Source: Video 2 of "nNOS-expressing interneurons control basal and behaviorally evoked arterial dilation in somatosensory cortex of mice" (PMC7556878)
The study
The authors use two-photon microscopy in awake, head-fixed mice on a spherical treadmill to measure the diameter of arterioles in somatosensory cortex, and test how local neurons affect it using drugs and chemogenetics.

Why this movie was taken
It is part of the basic description of the preparation, pairing behaviour with vessel imaging. Left: behavioural camera view of the mouse (greyscale). Right: two-photon view through a polished, reinforced thinned-skull window; green is FITC-dextran injected into the blood, so it fills the inside of vessels. A white arrow labelled "Diameter Measurements" marks where the surface (pial) arteriole is measured; its diameter is plotted over time as a green line, with a 10 µm vertical bar for the plot. The other vessels are not named. Genotype and any treatment are not stated for this movie. Vessel movies were nominally taken at 8 frames per second; playback speed and image scale are not given.

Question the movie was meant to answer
How does the diameter of the surface arteriole relate over time to the mouse's behaviour?

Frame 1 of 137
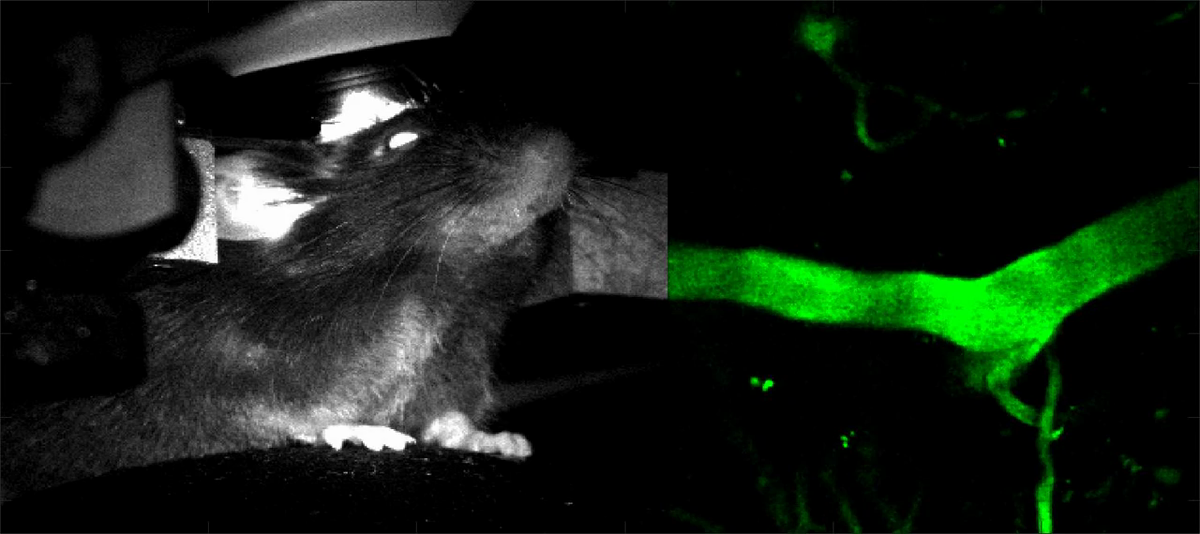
The system is the neurovascular unit of an awake mouse's somatosensory cortex: neurons, astrocytes and the pial arterioles that feed them. Smooth muscle rings the arteriole and holds it partly contracted. In other work, running or whisking excites local neurons, including nitric oxide-producing interneurons, and their signals relax this muscle within about a second or two. Because flow resistance falls steeply as a vessel widens, a small dilation delivers much more blood. Arousal signals such as noradrenaline can also act on the vessels, so behaviour need not reach the wall by one route only. Pairing the animal with its vessel asks how closely diameter follows movement.

FITC-dextran fills the plasma, so the bright column reports the lumen, while the muscle and neurons stay unseen. One large surface vessel crosses the field, bending where much finer vessels meet it; it is probably the measured arteriole, though the arrow and diameter trace have not yet appeared. The mouse stands with both forepaws planted on the treadmill, its whiskers swept back and down along the face, a posture consistent with rest. One frame cannot prove stillness, so I take this lumen only as a provisional baseline, probably set by resting tone.

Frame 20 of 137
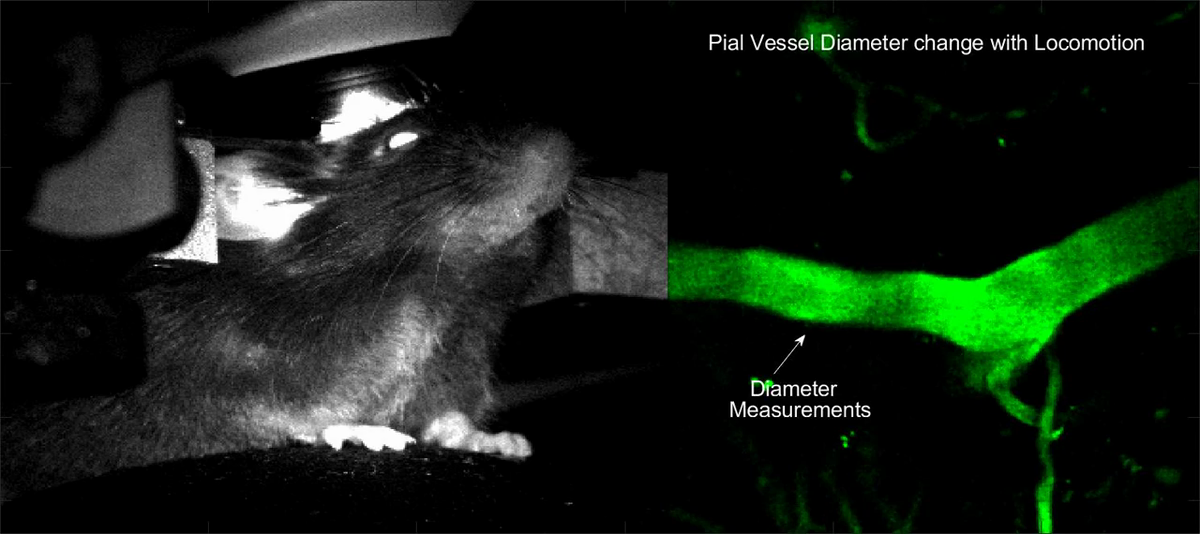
The arteriole and the mouse show no visible change: the lumen keeps its width, and the forepaws and whiskers hold the same pose. The fine grain of the dextran-filled plasma also looks unchanged, although flowing blood and detector noise should alter it from scan to scan. The opening image is therefore probably being held while the labels appear, so this interval cannot show that resting tone is steady or that the animal stays still.

The arrow confirms that the large vessel is the measured arteriole and places the measurement on its stretch away from the bend and its fine neighbours. The title names locomotion as the behaviour to be compared. Pial arterioles like this one supply the vessels that dive into the cortex, so relaxation of its smooth muscle would lower resistance upstream of the tissue. The provisional baseline still rests on a single moment, before any visible stepping.

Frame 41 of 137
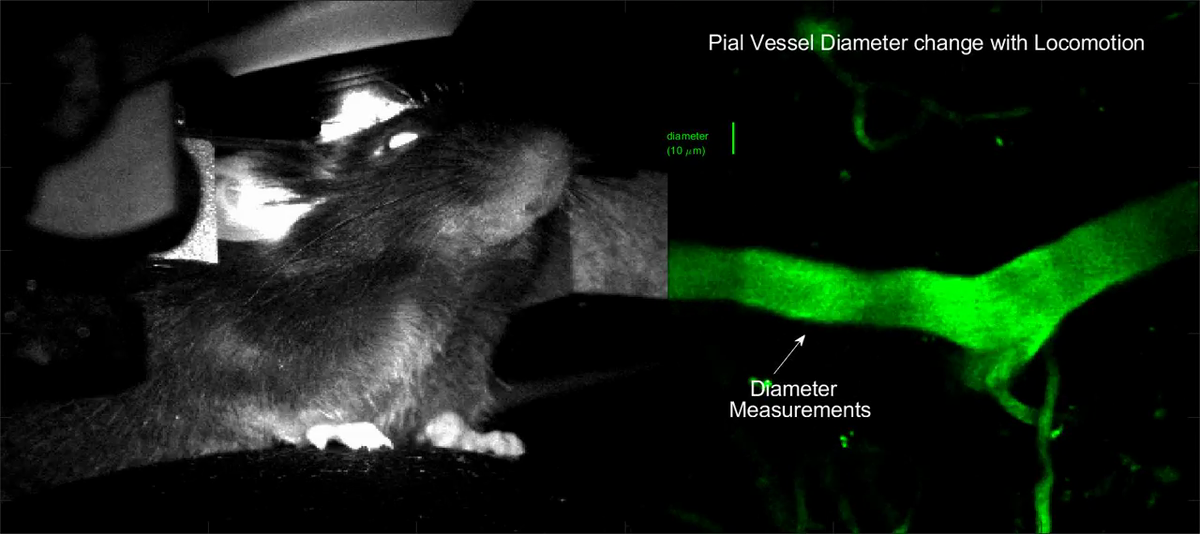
The mouse has made a small postural adjustment, with no clear stepping, and its arteriole keeps the same calibre. Both forepaws stay planted but sit slightly further back, the nearer one reshaped on the treadmill, and the whiskers now lie further back along the cheek. Live recording has therefore probably begun. Paws moving the same way could mean the ball rolled a little under the mouse or that it shifted its weight; two still moments cannot separate these.

Paw and whisker movements send touch and joint-position signals to somatosensory cortex, so local neurons may already be briefly active. The dextran-filled lumen at the arrow shows no clear widening, so the smooth muscle has probably kept its resting tone. Either the input was too weak or brief, or relaxation, which lags neural activity, has not yet developed. The diameter scale has appeared but no trace, so a change of a micrometre or so could go unnoticed.

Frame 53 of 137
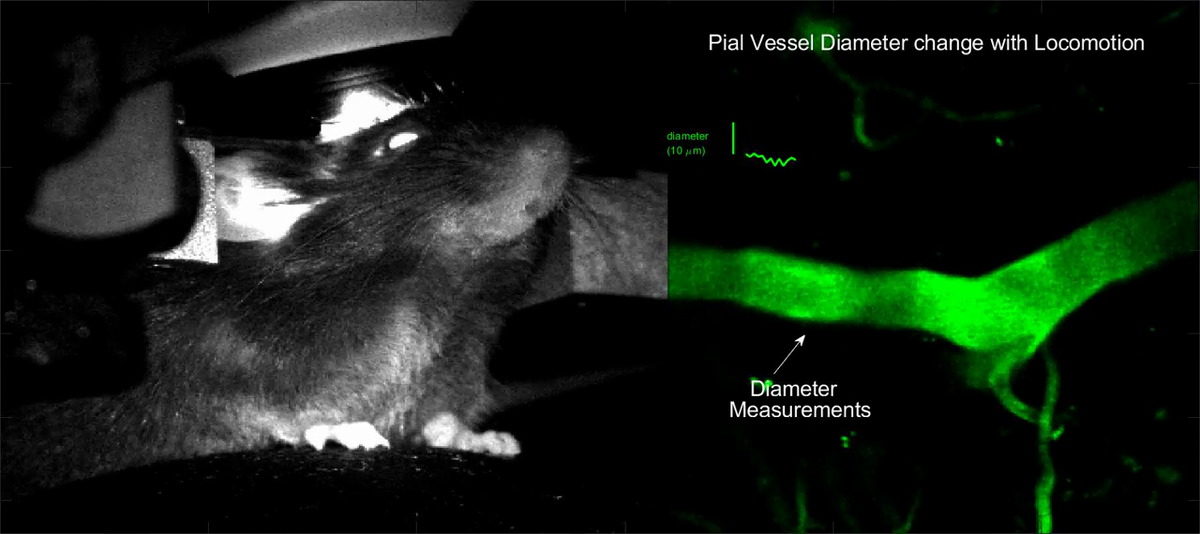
The arteriole is holding near its resting calibre while the mouse stays almost still, and the diameter trace now gives that rest a measured baseline. The trace starts level, dips by roughly 2 to 3 µm against the scale bar, then partly recovers, too small a change to see clearly in the dextran-filled lumen. Both forepaws stay planted, with only slight reshaping of the nearer one and no stepping, so the earlier postural adjustment was not followed by dilation.

The small dip could be a brief rise in smooth muscle tone. In other work, resting arterioles slowly constrict and relax without any movement, a rhythm called vasomotion. The quick zigzag riding on it is probably not muscle, which relaxes more slowly; heartbeat, breathing, slight brain motion or edge-detection error are likelier. Any locomotion-linked dilation must therefore exceed a couple of micrometres and persist across many samples.

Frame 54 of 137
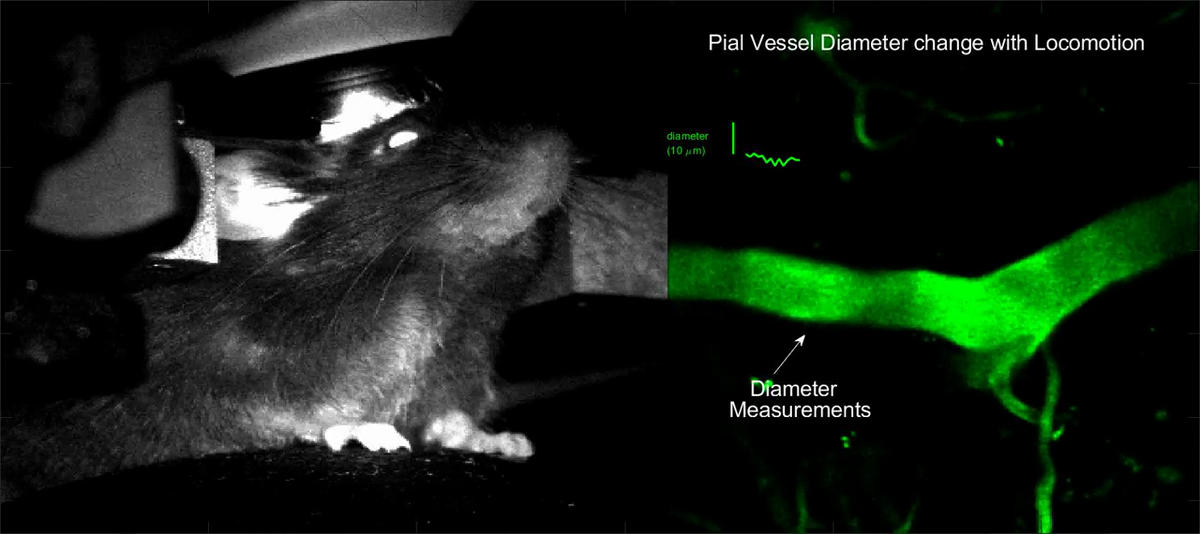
The mouse has just moved, while its arteriole has not responded: behaviour changes within one step of the movie and the vessel wall stays at resting tone. Several whiskers that lay back along the cheek now fan downward across the neck, so the facial muscles have probably begun to swing them forward. Both forepaws sit slightly further toward the nose, still in contact with the treadmill, and the shoulder fur has shifted too. This could be a weight shift or the ball rolling slightly under planted paws; no step is visible yet.

Whisker and forelimb movement should already be exciting somatosensory neurons, perhaps along with arousal. The trace gains only about one sample, nearly level, and the dextran-filled lumen at the arrow is unchanged. At the nominal rate that is roughly an eighth of a second, probably too short for smooth muscle to relax, so the absent dilation does not argue against coupling.

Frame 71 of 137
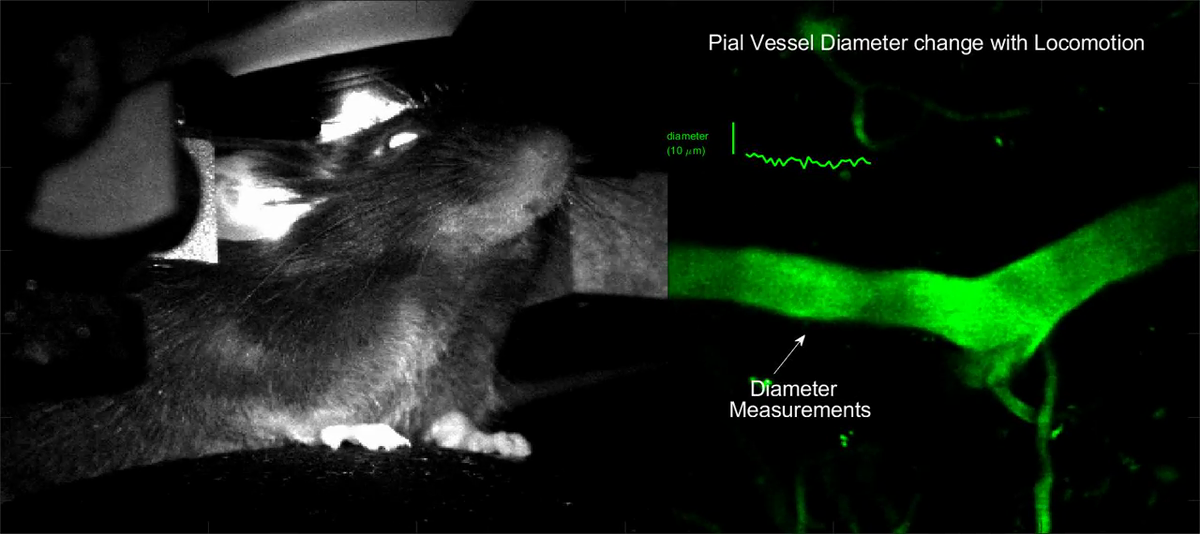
The arteriole lets two small movements of the mouse pass without dilating, and its smooth muscle is holding resting tone. After the first stir the whiskers lie back along the cheek within a few movie steps, and both planted forepaws settle slightly backward. Late in the interval the mouse stirs again, more weakly: the paws shift forward by a fraction of their length, whiskers swing down, and both then settle again. Neither stir contains a step, so these look like brief twitches of whisker and limb muscle, not locomotion.

The trace adds about 17 samples, roughly two seconds at the nominal rate. A typical dilation to the first stir should have begun by now, so its absence is informative; the second is too recent to judge. The sensory input was probably too brief or weak to relax the muscle measurably, though a dilation of about a micrometre could hide in the zigzag.

The earlier dip has not truly recovered: the lumen stays around 2 µm below the first samples. That could be a slow rise in tone, as in vasomotion, or recovery from a dilation before the recording. This is now a more secure resting baseline for any later locomotion.

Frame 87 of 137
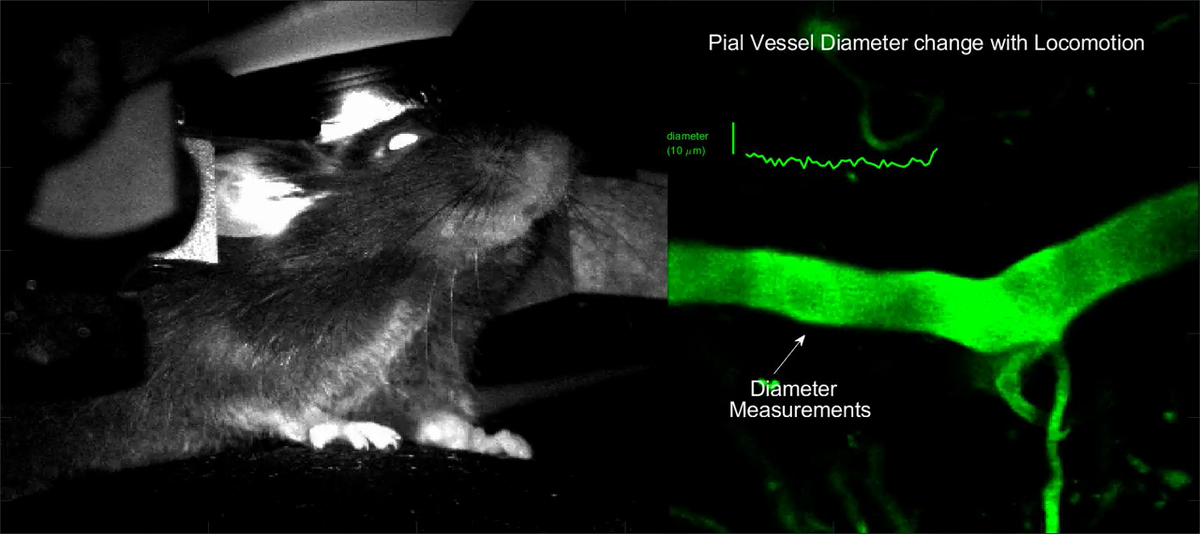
The mouse has broken its rest with a much larger movement, and the arteriole's measured diameter begins to rise almost at once. Until then both were quiet: the paws stayed planted and the trace ran flat for well over a second, confirming the resting baseline. Then, within about three movie steps, the whiskers swung forward and hang below the snout, the shoulder and trunk shifted, and the nearer paw spread its digits on the treadmill. This is probably the onset of locomotion, though no full stride is visible.

The trace climbs by about 4 µm, beyond the earlier zigzag. Smooth muscle may be starting to relax, but in other work dilation usually lags movement, and this rise takes less than half a second. The fine vessels also change together, some appearing and others fading, so the brain has probably moved through the focal plane, which could make the lumen look wider. A sustained increase would favour true dilation.

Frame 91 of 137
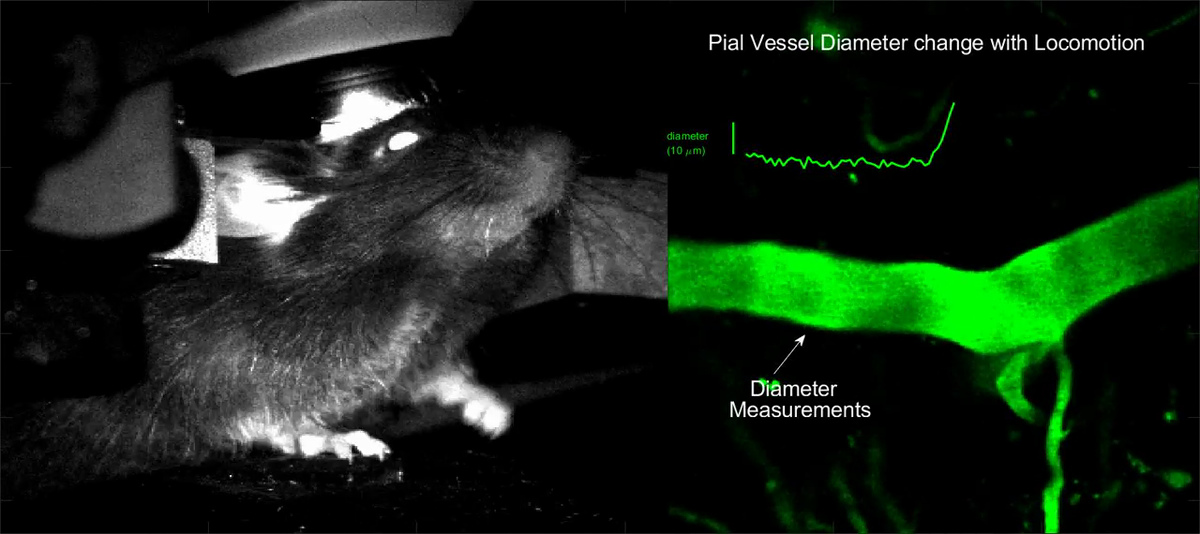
The mouse is now walking, and its arteriole is dilating strongly. The forepaws change position on the ball at each step of the movie, and the far one is finally lifted clear and reaching forward. Over the same four samples the trace climbs without a break, reaching about 18 µm above rest. The dextran-filled lumen at the arrow is now roughly a fifth wider than at rest, with both walls pushed outward.

This supports true dilation over a focal shift. The arteriole widens along its whole visible length, on both sides of the bend, whereas the fine vessel running down from the bend brightens but keeps its width. That brightening means the brain has indeed moved in depth, so part of the first few micrometres may still be apparent.

The climb takes about half a second if samples are at the nominal rate, fast for smooth muscle. Falling calcium is probably relaxing the muscle and letting blood pressure stretch the wall. Local neuronal signals such as nitric oxide could drive this, though its role in starting such responses is disputed (PMC12180670), and a pressure rise with exertion might add to it. The movie cannot separate these.

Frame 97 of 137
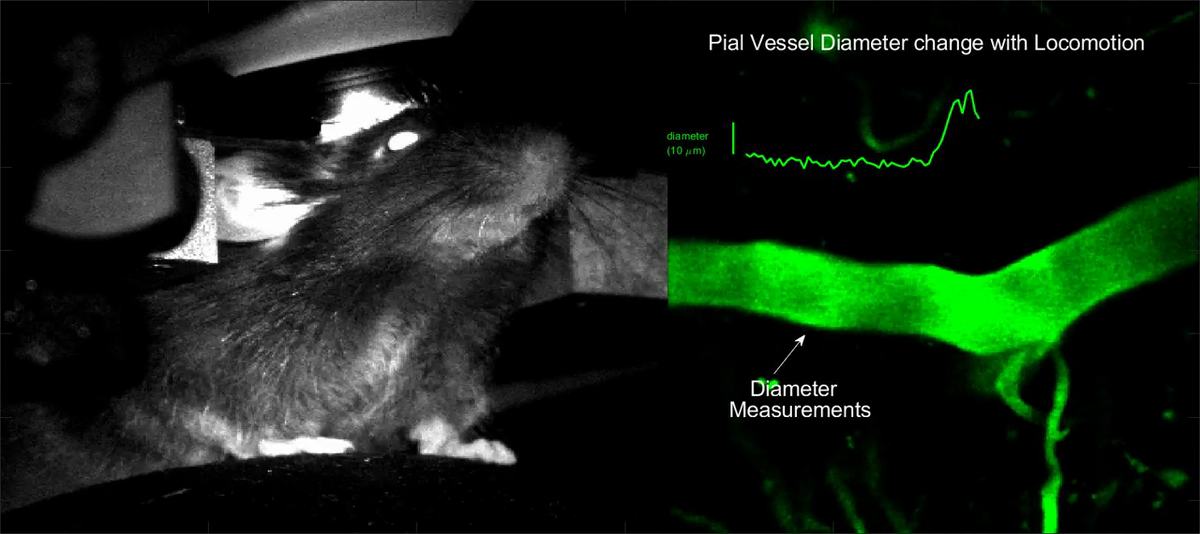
The mouse keeps walking and its arteriole reaches its widest, then starts to narrow, so smooth muscle relaxation has probably passed its limit for this bout. The far forepaw is set down, brought back beside the near one, reaches forward again, drops from view and replants, and the whiskers swing between the cheek and a hanging position. Sensory and motor drive, and probably arousal, therefore continue.

The trace reaches about 19 µm above rest, dips by about 3 µm, recovers to about 22 µm, then falls to about 14 to 15 µm. The first dip lasts a single sample and the dextran-filled lumen keeps widening through it, so stride-linked brain motion or edge-detection error is likelier there than muscle contracting and relaxing. The final drop is different: the lumen at the arrow peaks at about 30% wider than rest and then narrows with the trace, giving back about a fifth of its gain within two samples. The vessel images look blended over several scans, so their timing is only good to a few samples.

Some tone is therefore probably already returning, or the stretched wall recoiling as drive eases, although edge error may exaggerate how fast. The vessel remains far wider than at rest.

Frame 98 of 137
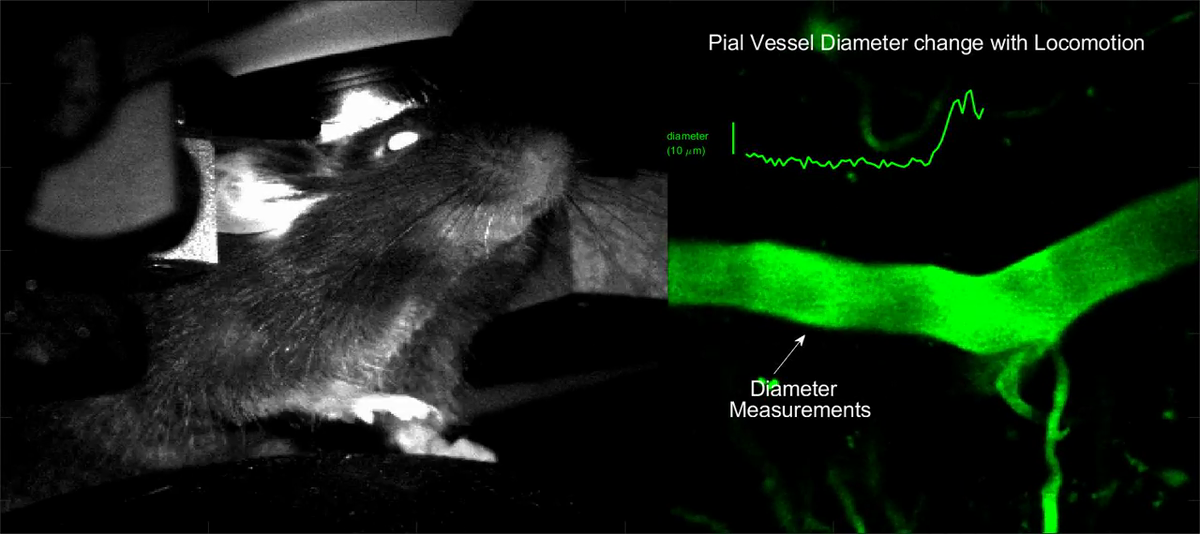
The mouse is in mid-stride, and its arteriole is still well dilated but continues to narrow slightly. The near forepaw, flat on the ball a moment ago, has lifted and swung forward to just above the far one. The far paw remains planted and has been carried slightly backward, as expected if it is pushing the ball in stance while the other limb swings. This alternation is clear stepping, so touch, joint-position and motor signals are probably still reaching somatosensory cortex, with arousal alongside.

The trace turns up by about 2 µm, to roughly 16 µm above rest, while the dextran-filled lumen at the arrow narrows a little further, to about 20% above its resting width. One sample, about an eighth of a second at the nominal rate, is too short for muscle to reverse, so the upturn is probably jitter riding on a vessel that is slowly losing its dilation. A vessel that narrows while the limbs keep stepping hints that its drive is not simply proportional to movement.

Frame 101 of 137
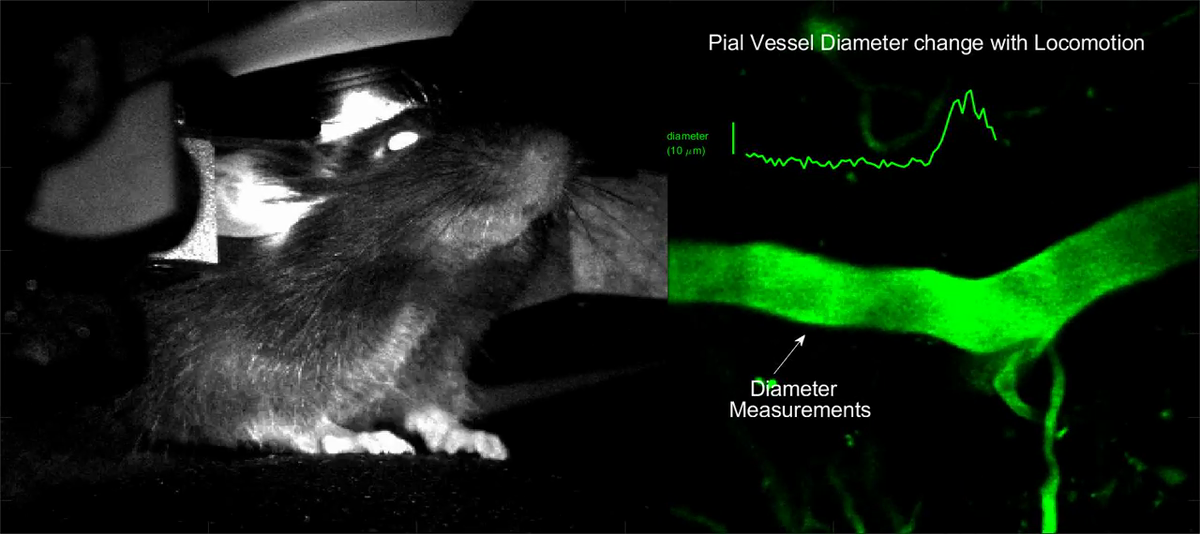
The arteriole is now losing much of its dilation although the mouse is still stepping, so smooth muscle tone is probably returning. The near forepaw comes down and lies well behind the far one, lifts again while the far paw drops from clear view, and then both are on the ball with the far paw leading. Both paws down could be a pause or just a moment of double support.

The trace drops, holds for a sample, then drops again, ending about 8 µm above rest. The dextran-filled lumen at the arrow narrows with it, and by now has given back nearly half of its peak widening, so the fall is real. The trace has lost a larger share, about two thirds, so stride-linked motion or edge error may exaggerate the last drop.

Diameter is therefore not simply following stepping. Dilating drive may have been strongest at movement onset and then faded, while noradrenaline, which contracts vascular smooth muscle in other work (PMC12516802), or the muscle's own response to stretch could help reconstrict the vessel.

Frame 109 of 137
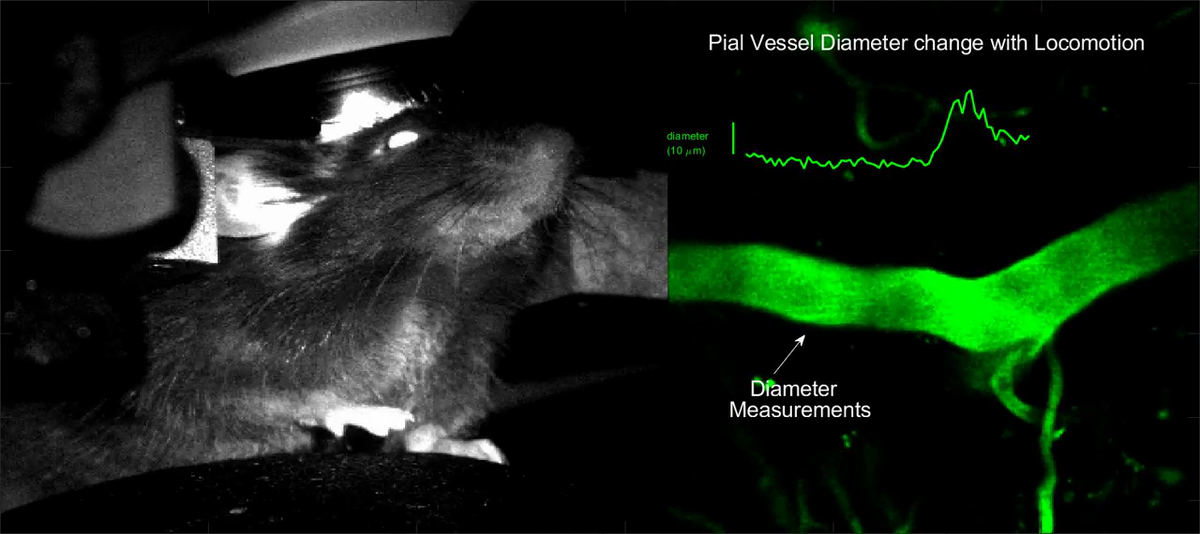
The arteriole's fall has slowed greatly, and it holds a partial dilation while the mouse keeps walking, so smooth muscle tone has probably settled between its resting level and its brief minimum. The far forepaw reaches forward in the air, replants and is drawn back beside the near one. By the end the near paw is lifted while the far one is planted ahead, so the moment with both paws down was probably double support rather than a pause. Whiskers still alternate between lying back and hanging down.

The trace rebounds to about 10 µm above rest, eases to about 7 µm and ends near 8 µm, roughly a second at the nominal rate with little further net loss. The dextran-filled lumen at the arrow does still drift narrower, from about 17% to about 12% above its resting width, far more slowly than before. The steep fall therefore has not carried the vessel all the way back to rest. An early surge of dilating drive at movement onset, followed by weaker and perhaps waning drive from sensory input and arousal, would fit this peak and shoulder. Stride-linked motion may still have sharpened the peak.

